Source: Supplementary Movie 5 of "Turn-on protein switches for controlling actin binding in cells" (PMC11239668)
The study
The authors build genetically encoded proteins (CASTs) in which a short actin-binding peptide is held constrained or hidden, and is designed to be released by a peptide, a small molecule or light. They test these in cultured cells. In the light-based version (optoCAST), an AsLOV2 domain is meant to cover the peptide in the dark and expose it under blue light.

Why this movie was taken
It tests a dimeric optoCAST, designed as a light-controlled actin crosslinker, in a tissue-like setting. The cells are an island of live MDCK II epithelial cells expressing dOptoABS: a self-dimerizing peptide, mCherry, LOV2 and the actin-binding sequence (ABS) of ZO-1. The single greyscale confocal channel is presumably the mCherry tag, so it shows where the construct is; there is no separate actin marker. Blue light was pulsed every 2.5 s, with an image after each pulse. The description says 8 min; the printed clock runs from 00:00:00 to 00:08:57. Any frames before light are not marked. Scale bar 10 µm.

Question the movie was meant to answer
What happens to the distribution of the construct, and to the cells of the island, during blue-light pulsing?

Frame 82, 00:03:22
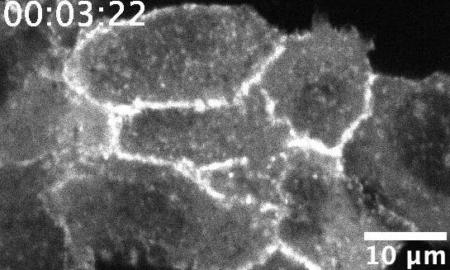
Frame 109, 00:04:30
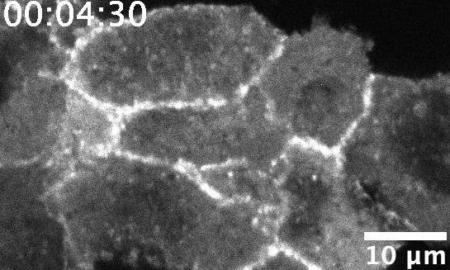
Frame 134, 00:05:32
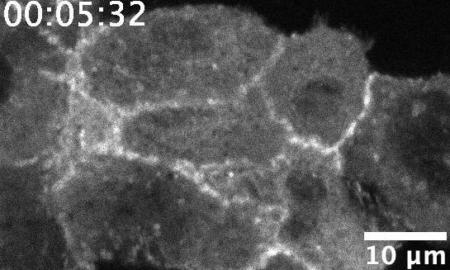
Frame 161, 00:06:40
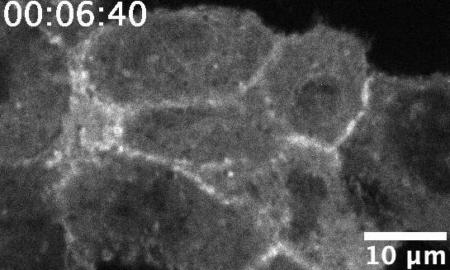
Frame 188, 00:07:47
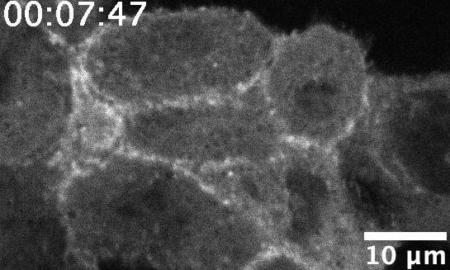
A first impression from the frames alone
Junctions lose construct one after another, each within tens of seconds, rather than together. Seen: the elongated-spiky contact fades between about 4:00 and 4:30. The marginal-elongated contact drops sharply between about 5:05 and 5:22. The spiky cell's right-hand contact stays strong then and breaks into beads only after about 7:10. Its lower contact persists to the end. Uniform bleaching cannot do this. Inference: junctional actin or its crosslinks may fail contact by contact under load, or sustained dimer binding may destabilize particular actin belts. A slowly sinking section crossing junctions of different height would also give a staggered order.

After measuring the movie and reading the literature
Cell borders fade at different times
In one blue-lit island of kidney cells, six of eight measured cell borders lost about 35-50% of their bright protein line at times spread over roughly two and a half to three minutes, but one imaging plane cannot tell real loss from cells rising or the focus sinking.

The decisive tests are missing: there is no z-stack, no focus record, no junction marker and no control movie of an island. What follows concerns one island.

Six of eight measured cell borders lose 35-51% of their brightness above the flanking cytosol, after correction for whole-field fading; two lose only about 15%. The six do not fall together. The elongated-spiky border has its midpoint at 4.0 min, marginal-spiky near 4.7, marginal-elongated near 5.1 and spiky-right near 7.25. Seven of 15 border pairs are separated by the bootstrap in a step fit, and five of 15 in a first threshold method. The spread is therefore shown, but a strict sequence is not. Spiky-lower moves between 5.8 and 8.0 min depending on method, was nearly saturated at the start, and swaps last place with spiky-right when the field correction is dropped. Four of six falls take 42-62 s and two take at least 2 min, so 'each within tens of seconds' is too strong, as is 'lose'. Lateral drift and repeated frames do not explain the result.

The cause is open. Small surface puncta, possibly microvilli, also clear cell by cell: at 1.4 min in the spiky cell, about 4 min in the elongated and marginal cells, later or never in three neighbours. Border times rank with the later-clearing neighbour (rho 0.75-0.81, p 0.05-0.08, n=6). That fits a section leaving the tops of taller cells first. But the ranking is zero with the earlier-clearing neighbour and non-significant with the mean, and elongated-bottom does not fit well. The spiky nucleus first becomes less and only later more distinct. Borders do not broaden as they dim, and a tilted plane does not fit.

I put 30% on focus sinking, 30% on cells rounding and rising, 28% on true contact-by-contact loss and 8% on cell-wide apical collapse. Some shape change is real: the spiky border moves inward and late gaps open. Light-driven constriction does make MDCK cells taller (PMC9474505), but height was not measured here.

Fig. 6c of the source shows this island before and after and counts detachment, about 55% against about 5% in mCherry-only cells. Supplementary Fig. 12 shows HEK cells only, and the full review file is silent on this experiment. Left as new is only the uneven timing in one island. Focus-locked z-stacks with a junction marker, across several islands and mCherry-only controls, would settle it.

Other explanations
1. Real contact-by-contact loss of construct or junctional actin, about 28%. For: constant ridge width as intensity falls, gaps and rounding, paper reports detachment against mCherry-only. Against: surface puncta vanish too; the marginal-spiky fade (about 4.7 min) precedes its clear gap (after about frame 174, 7.2 min); no marker or z-stack. Load and dimer binding are untested.
2. Whole-cell apical actin collapse, with contacts following their cells, about 8%. Same puncta evidence and the same counter-evidence as the best explanation; indistinguishable from height here.
3. Bleaching or uneven saturation alone, about 2%. Cannot make spiky-lower rise until about 5 min; spiky-right has no near-saturated path points at the start and still falls late. Field correction does change single times.
4. Light damage from the 405/488 nm pulses as the driver, about 2% as a separate cause. mCherry-only control in Fig. 6c argues against, but is shown as before/after stills only.

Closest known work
Nearest opened: PMC11239668 (source; passages, Fig. 6): the same island and its detachment. Left as new: only the uneven timing of border dimming, in this one island.
PMC9474505 OptoShroom3 (opened, passages): light-driven apical constriction makes MDCK cells taller while volume is kept; response within minutes. Same cell line family and light control; different actuator (Shroom3), confluent sheet, and no junction-by-junction fading in the passages read. It makes the rising-cell reading plausible but does not test it.
PMC2685374 (opened, passages): PKC activation disassembles apical junctions through contractility, with rounding, in pancreatic epithelium; chemical trigger, no staggered order in passages read.
PMC13370384 (opened, only introductory text returned): contact rupture in stretched MDCK islands.
Not opened, search openings only: PMC11888364 (Fimbrin at tricellular junctions), PMC11525174 (monolayer rupture), PMC5942811 (excess alpha-actinin-1 destabilizes E-cadherin adhesions).

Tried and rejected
Tilted-plane fit: R2 0.04 with a noisy point-wise metric. Ridge broadening as a defocus sign: not found. Puncta windows near junctions were contaminated by the junction (spiky right) and replaced by interior polygons. Threshold timing gave a useless upper bound for elongated-spiky; a step fit with three normalisations narrowed it but left spiky-lower unplaced. Two of three flanking-cell summaries did not reach significance, one being exactly 0. Repeated frames and xy drift rejected. Other movies gave no junction control. Corrected from my first draft: the claim that the order at the late end survives without field correction was wrong, and the Peer Review File has now been read in full.

